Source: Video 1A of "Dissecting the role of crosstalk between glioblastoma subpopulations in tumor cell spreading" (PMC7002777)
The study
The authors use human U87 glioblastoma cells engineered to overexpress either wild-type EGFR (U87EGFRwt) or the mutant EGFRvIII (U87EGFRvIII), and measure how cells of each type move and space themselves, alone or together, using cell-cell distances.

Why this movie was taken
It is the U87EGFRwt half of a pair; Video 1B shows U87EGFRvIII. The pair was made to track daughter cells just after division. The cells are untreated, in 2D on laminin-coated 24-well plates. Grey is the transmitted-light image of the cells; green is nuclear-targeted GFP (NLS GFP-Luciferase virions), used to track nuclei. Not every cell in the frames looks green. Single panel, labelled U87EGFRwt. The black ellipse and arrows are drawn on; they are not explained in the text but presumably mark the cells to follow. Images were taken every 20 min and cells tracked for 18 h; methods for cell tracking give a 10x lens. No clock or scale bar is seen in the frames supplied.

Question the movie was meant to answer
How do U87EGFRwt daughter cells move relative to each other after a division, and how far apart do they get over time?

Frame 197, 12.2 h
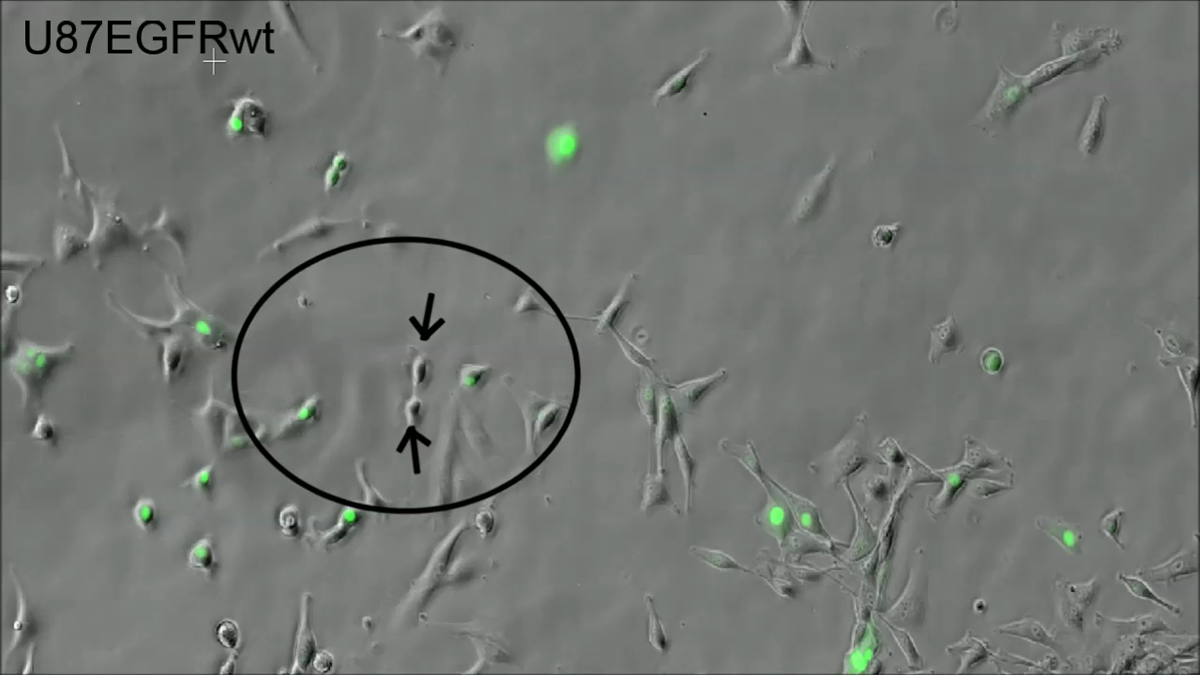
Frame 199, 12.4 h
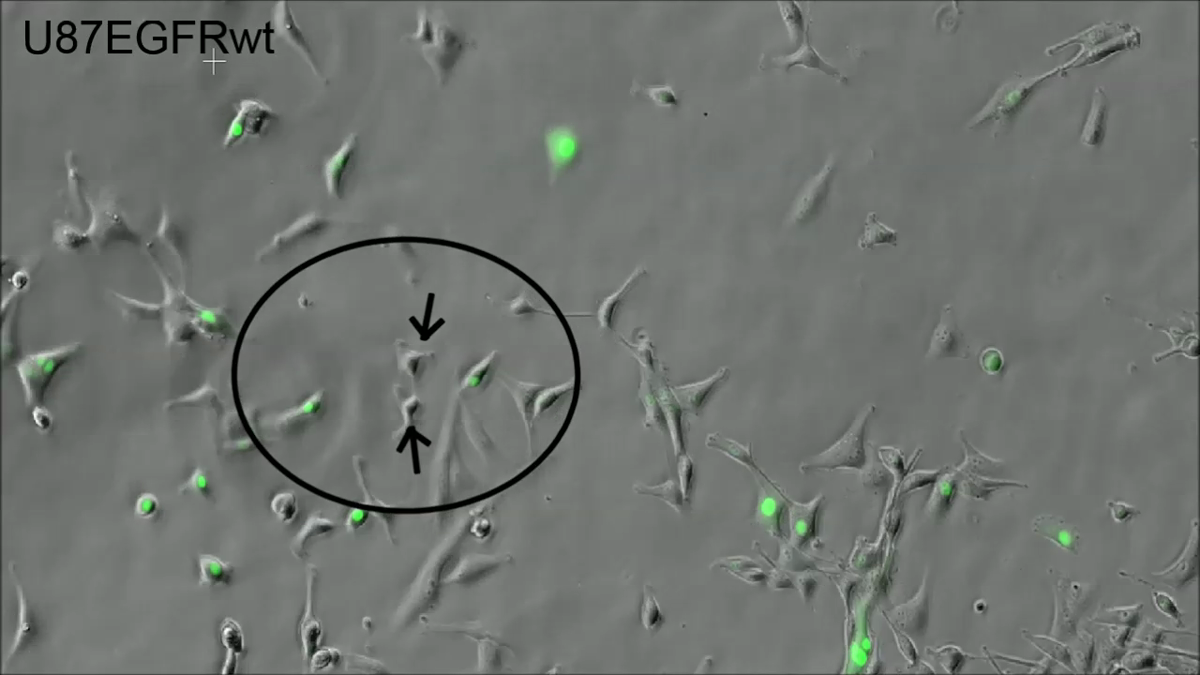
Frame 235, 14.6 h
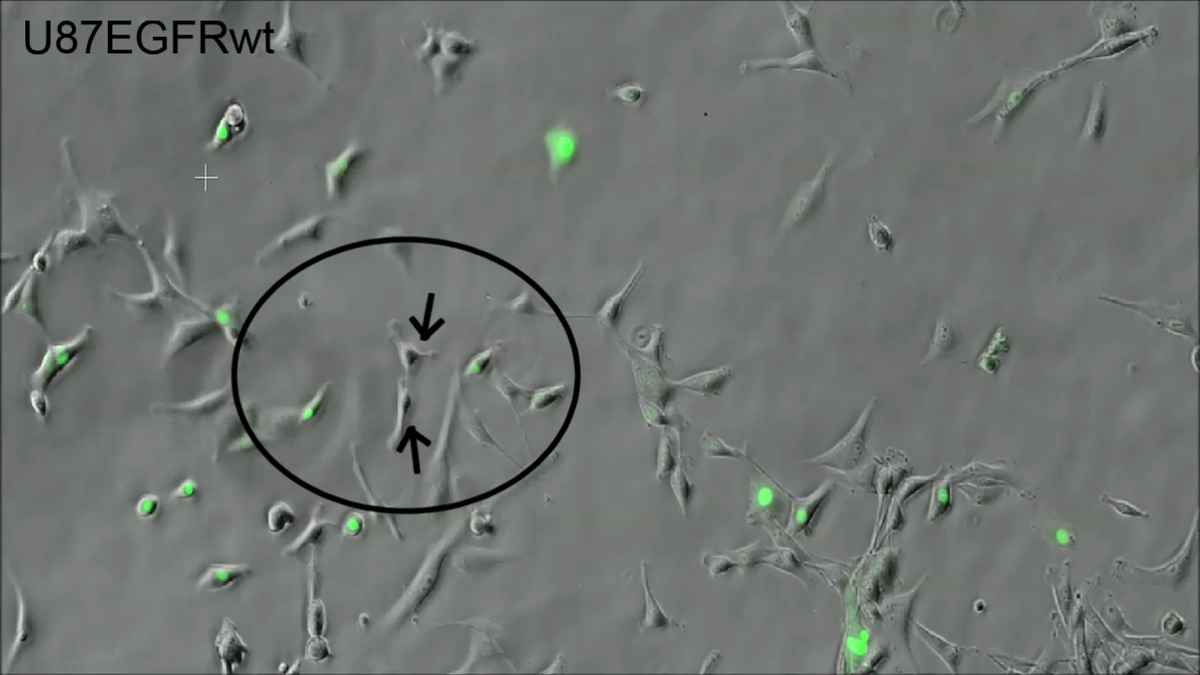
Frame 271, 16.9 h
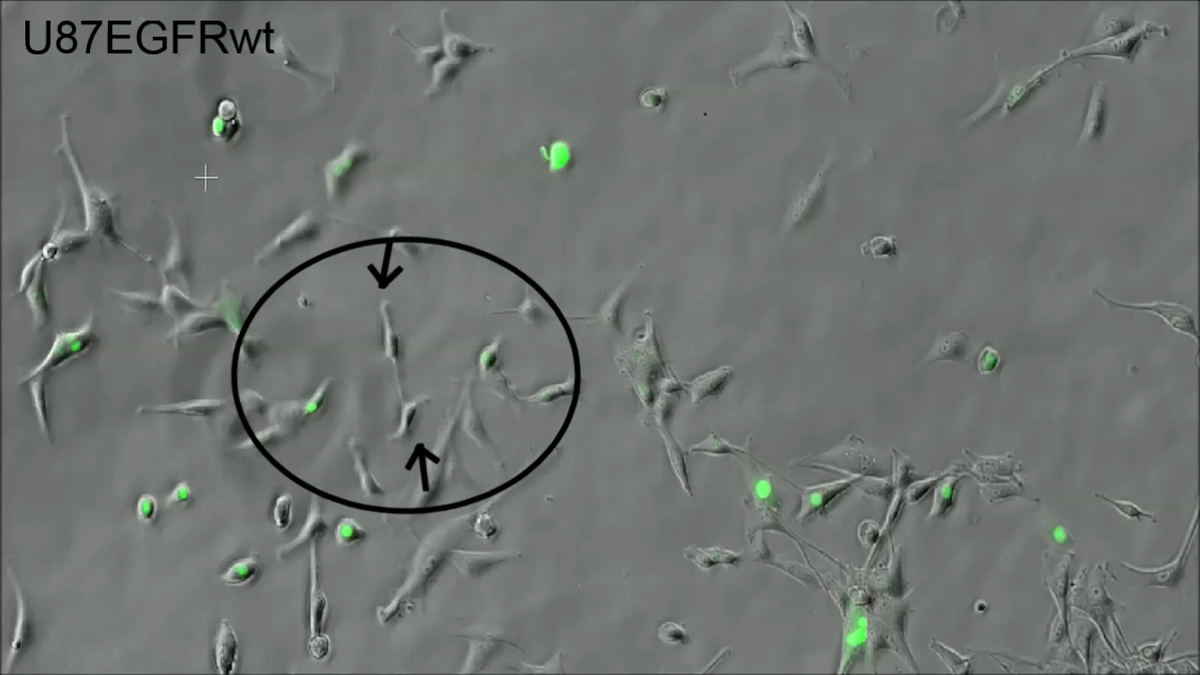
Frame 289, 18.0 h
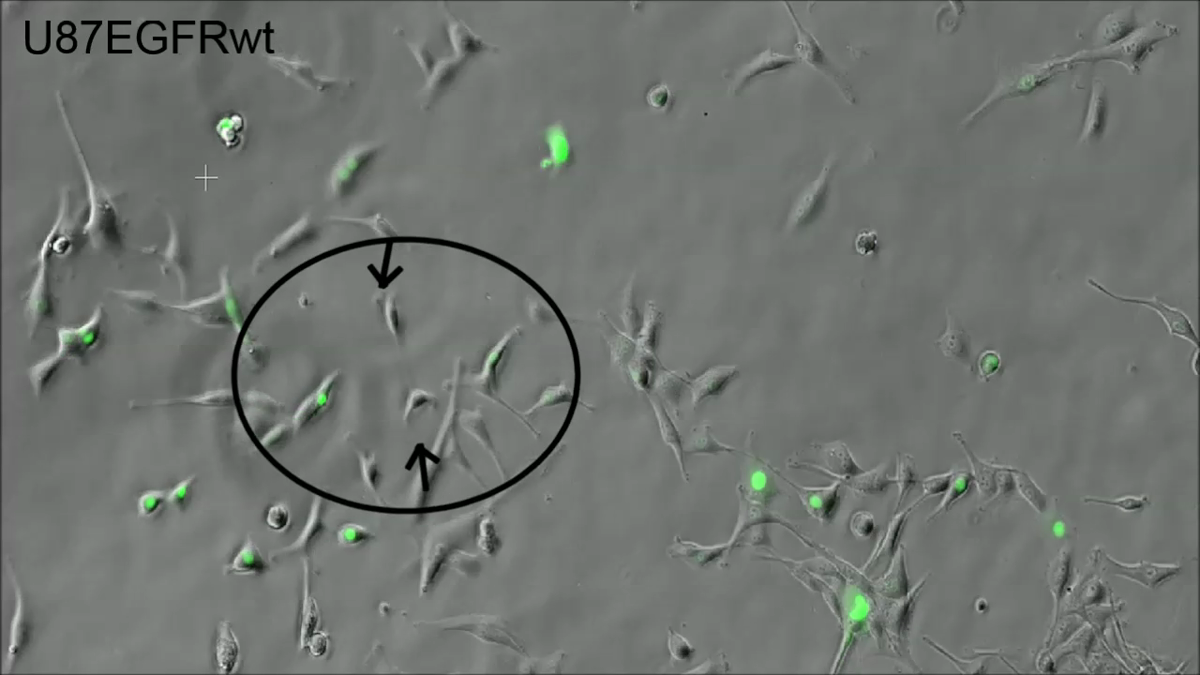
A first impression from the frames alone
Compact NLS-GFP becomes a dim fan in a spread cell, then partly regathers: possible transient nuclear envelope rupture. Seen: at 15.9 h the reporter is a compact bright spot. At 16.4-16.9 h it is a pale fan reaching into the attached cell body, and at 18.0 h it is an elongated, more concentrated patch. The cell never rounds, so mitosis is unlikely. The GFP-positive cell just inside the ellipse keeps a compact nucleus in the same exposure, so whole-field defocus is unlikely. A paler, hazier signal in the several-armed cell at 3.1-4.6 h, compact again at 4.8 h, may be an earlier, weaker episode. Established: NLS-GFP escapes when the nuclear envelope ruptures and is reimported after repair, and cell tension or compression can cause rupture. Inference: the nucleus sat at the end of a taut process before the change, so traction might have opened the envelope. Local defocus, or a dim cell overlapping this one, remains possible.

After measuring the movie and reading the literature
Two glioblastoma cells leak nuclear marker between divisions
In two supplementary movies, one attached glioblastoma cell in each (once in the first, twice in the second) suddenly spills its nuclear green marker into the whole cell without dividing and takes at least part of it back, most likely because the nuclear envelope broke and resealed.

A nuclear-targeted GFP should stay in the nucleus of an interphase cell. In Video 1A one attached, many-armed U87EGFRwt cell (1 event in 19 green tracks) keeps a compact green nucleus, then in one image step the green spreads through the cell body; in the last image it has partly gathered again. The movie holds only about 13 distinct images, so the fan is one image and the regathering another, and the hour labels cannot time them.

No marker of envelope rupture, second nuclear marker, z-stack or myosin inhibition is available. The opening of the envelope is inferred, and the cause is untested.

What is seen is a redistribution. Peak falls from 123 to 39, half-maximum area grows from 90 to 424 px, and total green drops about 10%; the final peak is 67. Transmitted-light sharpness is unchanged. Most nuclei barely change in that step, but one elsewhere dims and widens more mildly (78 to 48, area 64 to 106), and was not resolved. The suggested earlier episode is absent: the spot does not widen. A true mitosis in the same field also disperses the reporter, but rounds and leaves two daughters.

The companion Video 1B, with about 60 images, carries most of the weight. One U87EGFRvIII cell (1 of 12 long tracks) goes from a sharp nucleus to nearly uniform green in one step (peak 94 to 39, area 394 to 1097, total about 0.9), shows its nucleus one image later, and does it again (88 to 55) before recovering fully. It never rounds, and bright neighbours are steady in those steps. Against a simple fast repair, the peak stays low and cytoplasm green for about 20 images after the first event.

The best explanation for these 3 dispersals in 2 cells is transient interphase nuclear-envelope rupture and repair, about 80%; an import failure is the main rival. The reader's 'taut process' cause is not tested. A neighbour adjoins at all three dispersals, but contact is prolonged in both cells, so this is only a lead.

The source paper uses the reporter for tracking; its searched text, supplement legends and Fig. 2 do not mention leakage. The S1A picture was not viewed. The nearest paper opened, PMC10329659, shows U87MG leaking and re-importing an NLS reporter after laser rupture; PMC7529418 and PMC13761373 describe spontaneous and repeated ruptures in other cells. What is left is a small case: no imposed rupture, two U87 derivatives on laminin, one cell each. It is a new case of a known kind.

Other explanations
1. Import failure or regulated export without a hole, about 7%. For: slow completion in Video 1B; NLS-GFP alone cannot separate this. Against: near-complete one-image switch and re-entry beginning one image later.
2. Local defocus or tilt, about 5%. For: one other nucleus dims and widens in the same 1A step. Against: transmitted light stays sharp, 10x/0.3 lens has a large depth of field (a check plus established optics), and the signal takes the cell's shape.
3. Green belonging to a second dim cell, about 4% for Video 1A; not plausible in 1B, where the isolated body fills with green. Against in 1A: the compact nucleus vanishes as the fan appears and the total is conserved. For: the cell overlaps a neighbour and images differ a lot.
4. Mitosis or slippage, about 3%. Against: spread throughout, no daughters; the nucleus is visible again one image later in 1B.
5. Display scaling, bleaching or splicing, about 1%. Most neighbouring nuclei steady in the same images.

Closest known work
PMC10329659 (opened at passages), nearest: U87MG and U251MG with NLS-tdTomato; the envelope is ruptured by laser, the reporter leaks, and almost all U87MG cells gradually re-accumulate it. Same: parental line, reporter logic, recovery. Left as new: no imposed rupture or pore; migrating EGFRwt and EGFRvIII derivatives on laminin, 2 cells, 3 events.
PMC7529418 (review, opened at passages): summarises Vargas 2012, spontaneous ruptures in cultured osteosarcoma (about 8% of cells) and HeLa cells, and repeated rupture-repair in lamin-deficient cells. Same phenomenon, other cells.
PMC13761373 (opened at passages): repeated ruptures at nuclear blebs of MEFs (2.2 per bleb in WT). Differs: blebs cannot be resolved here.
PMC3342953 (Vargas 2012): tried, not in the open collection.
PMC5896979 and PMC5527285: search results only, not opened.

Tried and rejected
- Earlier episode at 3.1-4.6 h: area does not rise.
- Round cell at right of 1A with diffuse green (frames 168-256): rounds and blebs, not an attached-cell event.
- Upper 1A cell, peak 133->59 at frame 108: mitosis.
- Automated flag in 1B at frame 255 (peak 155->108, area 482->1139): nucleus stays distinct and the already green body flattens. The flag thus gave 3 hits in 1B, of which 2 were kept after viewing.
- 1A nucleus near (480,360), peak 78->48 in the same step as the fan: left unresolved.
- Other same-step changes in 1B: dim object at (40,132) total 0.68; (471,333) total 0.76 and (446,343) total 1.61, two close objects whose segmentation probably exchanged area (the cause is inferred).
- Timing from the 1A clock: impossible with about 13 images; nuclear steps of 7.5 px (1A) and 4.8 px (1B) per image do not fix the interval.

